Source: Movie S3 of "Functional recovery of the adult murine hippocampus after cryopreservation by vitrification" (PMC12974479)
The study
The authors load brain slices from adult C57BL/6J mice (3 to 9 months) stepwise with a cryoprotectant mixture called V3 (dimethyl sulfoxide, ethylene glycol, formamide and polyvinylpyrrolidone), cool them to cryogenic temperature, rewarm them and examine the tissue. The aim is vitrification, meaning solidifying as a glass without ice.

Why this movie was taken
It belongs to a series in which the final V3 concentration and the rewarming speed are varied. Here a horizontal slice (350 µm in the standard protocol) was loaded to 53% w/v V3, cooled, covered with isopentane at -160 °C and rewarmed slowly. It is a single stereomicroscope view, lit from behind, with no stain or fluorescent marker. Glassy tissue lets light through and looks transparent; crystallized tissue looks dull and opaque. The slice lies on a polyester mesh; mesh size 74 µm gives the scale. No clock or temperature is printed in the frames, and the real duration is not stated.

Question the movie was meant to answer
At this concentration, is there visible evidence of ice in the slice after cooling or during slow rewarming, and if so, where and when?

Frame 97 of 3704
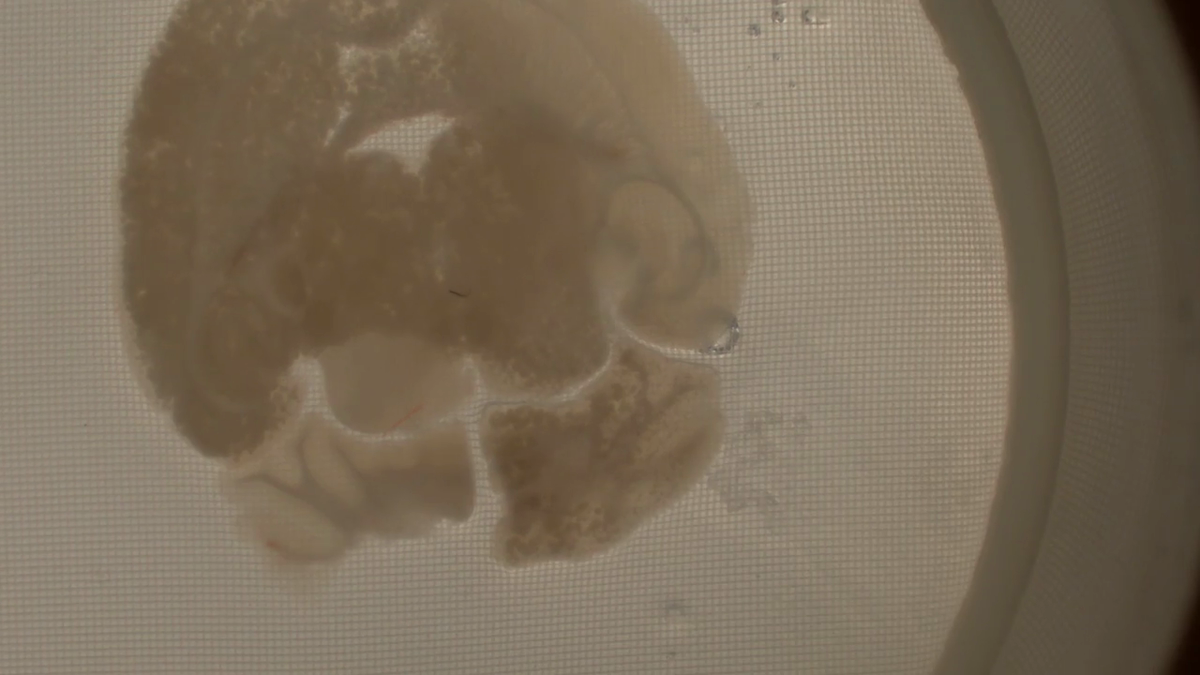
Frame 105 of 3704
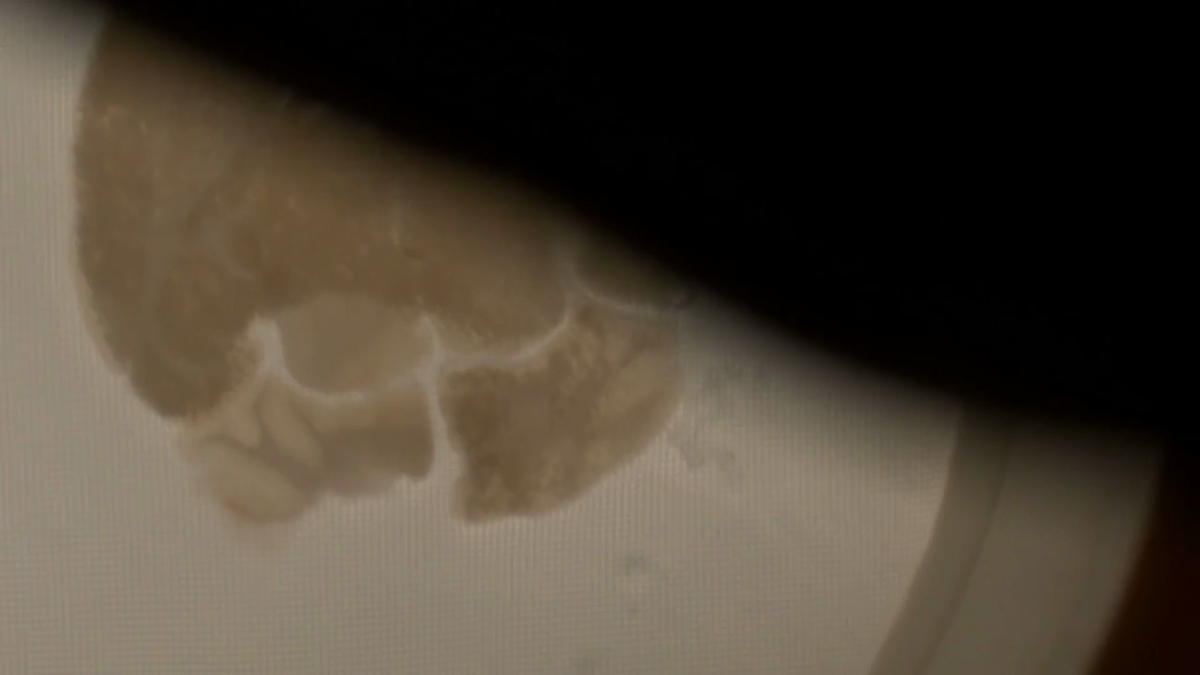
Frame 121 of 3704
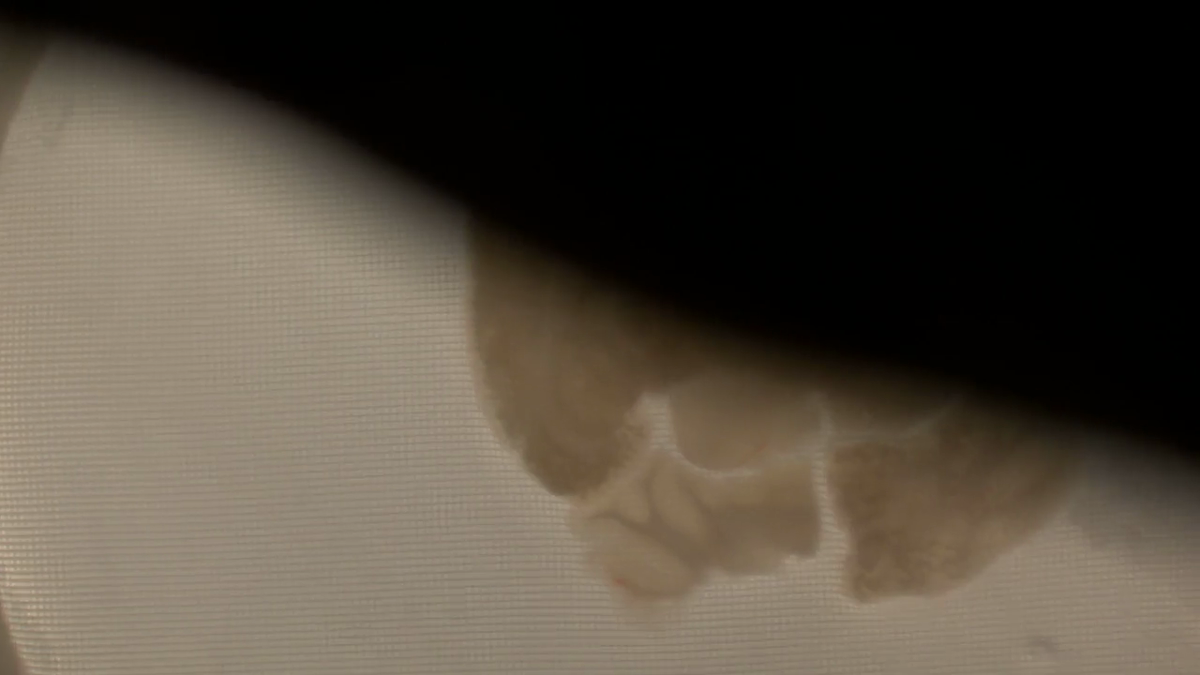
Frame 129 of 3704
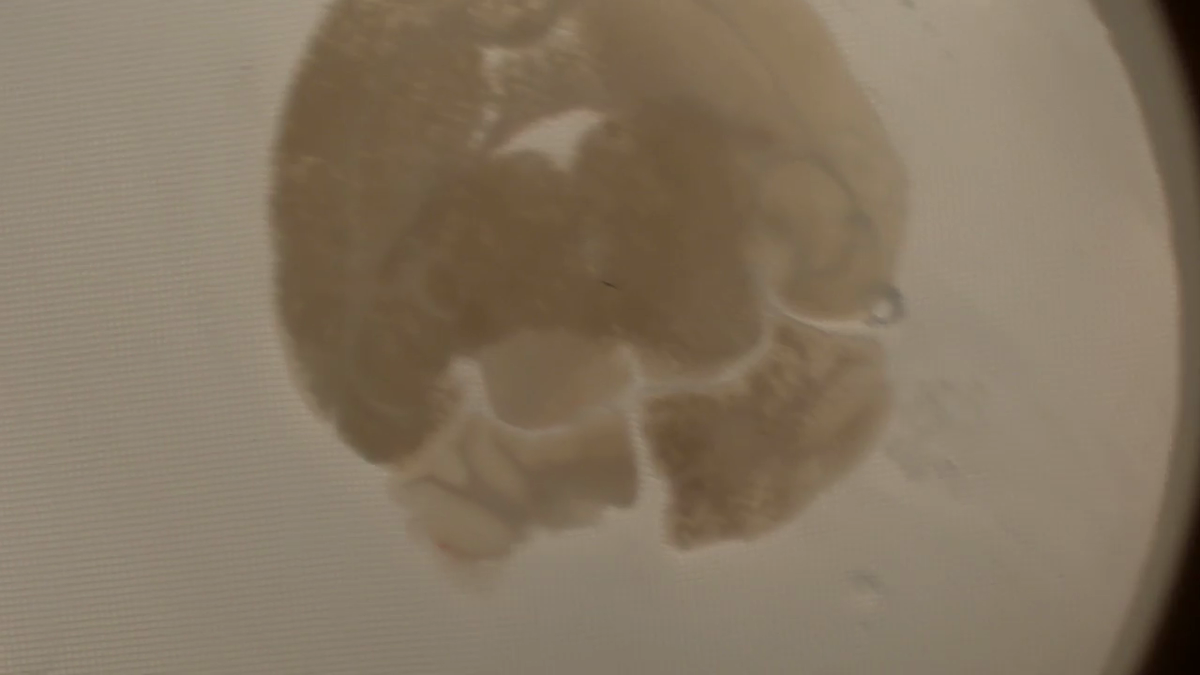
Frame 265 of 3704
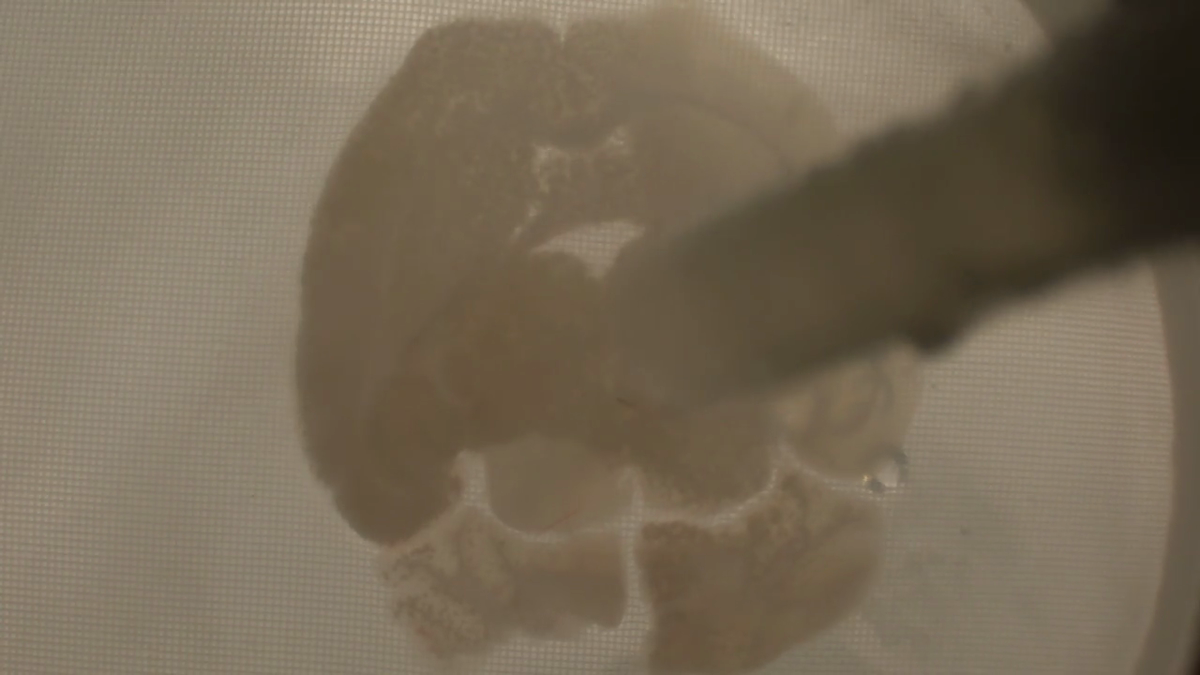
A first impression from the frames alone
Myelinated tracts reverse optical sign with the tissue's ice state. Seen: these tracts are darker than grey matter where tissue is translucent, pale against it where tissue is opaque (dull hemisphere from 97, once-translucent side by 1585-1657), and dark again on both sides after clearing (3169-3697). Known: myelin scatters light and white matter holds less water than grey matter. Inference: grey matter forms more light-scattering ice than these tracts, so the sign of the contrast could be a label-free local indicator of ice that depends less on lamp level than raw opacity. A film over the slice would not readily reverse contrast twice in register with anatomy.

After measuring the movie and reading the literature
Nerve-fibre sheets look pale in iced brain slices
In five backlit mouse brain slices that turned opaque with ice, the thin nerve-fibre sheet under the cortex looked lighter than its surroundings in 8 of 9 sides measured and dark after thawing, but several other fibre bundles stayed dark.

Nothing here measures ice, water or crystal size inside a tract, and the broad claim, that tracts in general reverse where there is ice, failed its test: the thick genu of the callosum in S4 stays dark although the slice is opaque. What survives is narrower and concerns the external capsule, the thin fibre sheet under the cortex.

In 8 of 9 capsule sides, from five opaque slices (45%, 52%, 53%, 54% and 0% V3), the capsule was pale while the tissue was opaque and dark after thawing. S4 left did not show it. The full sequence dark, pale, dark was recorded once, in S3 right: on one fixed trace the contrast went from -0.025 (frame 240) through zero to +0.012 (1653), and on a trace through the final position to -0.050 (3690). A trace drawn on the pale ridge instead gives a weaker early dark value, -0.010. Traces 24 or 36 px away do not change sign.

Simulated haze and blur only shrink the contrast. In S3 right both flanks lost more light (0.215 and 0.230 log units) than the tract (0.181), with a constant mesh background. So the opaque state attenuates light less in that tract than beside it. The 0% slice also changes (+0.020 to -0.020), so cryoprotectant is not required. The glassy 65% slice keeps a dark capsule; in the lightly crystallized 59% slice only the callosum was measured, and it stays dark.

Several results count against a simple reading. S3 midline callosum looks dark throughout, and so does the hippocampal fibre layer in the frozen 0% slice. Contrast is near zero over a long stretch of intermediate opacity. The left hippocampal layer in S3 is only weakly pale (two standard errors) and darkens before the capsule. Part of the pale band may be a neighbouring strip: in the 0% slice it is wider than the tract, off-centre by 5-7 px, and at the end only 64% of blocks were dark.

Lower freezable water in white matter is a reasonable but untested cause; crystals of another size or orientation would look the same.

The paper reports opacity but not tract contrast in the passages read, although SI Figs S3A and S4A show the pale band. Nine searches found no report of it; the nearest other paper opened is MRI of frozen brain. The effect is real in these slices, a few per cent in size, and probably ordinary optics of freezing.

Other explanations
1. Frost, haze, blur or exposure. Against: simulated blur and veil on frame 240 shrink contrast to zero without reversing it (-0.0009 at sigma 16 px; -0.0024 at 90% veil), mesh background unchanged. About 3%.

2. A neighbouring pale strip is taken for the tract, which merely loses its dark contrast. For: in the 0% slice the pale hump is wider than the later dark line, peaks 5-7 px to its cortical side and persists there; at 1401 only 64% of blocks were dark; in S3 a pale shoulder remains after thawing, and the left pale ridge is 2-9 px from the final dark trough. Against: pale replaces dark at the same edge distance in S3 right, S2 and S1 right within 0-5 px. Contributes to amplitude; as sole cause about 15%.

3. Equal ice, but different crystal size or orientation in fibres. For: bundles differ. Untested. About 25%.

4. Freeze-concentrated cryoprotectant index-matches myelin. Against: the 0% slice has none. About 7%.

5. Uneven cryoprotectant loading. Not needed for the 0% slice; may affect timing. About 5%.

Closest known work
Nearest opened: PMC12974479 (source; word search and figures): same slices, shows the pale band in SI figures without comment, reports opacity from ice. Left as new: the measured sign change of the capsule and the exceptions to it.

PMC10836069 (opened by word search): MRI of frozen human brain at -7 °C keeps grey-white contrast; suggests unfrozen water in compartments and attributes contrast to T2. Same theme of tissue water on freezing; different modality, no optical reversal in the passages read.

Titles and openings only, not opened: PMC9788127 (microwave permittivity of bovine white and grey matter before freezing and after thawing); PMC10007682 and PMC11175356 (optical sensing of freezing depth); PMC6393517 (regional optical clearing of brain).

Lead from memory, unverified: frozen block-face photographs may show altered grey-white contrast; searches 26 and 35 returned no statement of it.

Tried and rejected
Bright-path versus dark-path tracking: dark lines carry bright shoulders, so signed scores were weak (left +0.013 at 211, -0.008 at 3690; right between -0.006 and +0.014); replaced by fixed traces and edge-aligned profiles.
Universal reversal: rejected by S4 genu (-0.018 at 302, -0.035 at 1499, -0.109 at 3690; the minimum was searched for, so it favours dark), and by S3 midline by eye.
Sign as an ice threshold: not supported; near zero at intermediate opacity and different times for different tracts.
Blur and veil: rejected by simulation.
S4 left capsule: no clear dark trough on the measured rows, so not counted as a reversal.
S7 capsule and the other 0% capsule side not measured. S5, S6, S8-S11 not opened (limit of five).

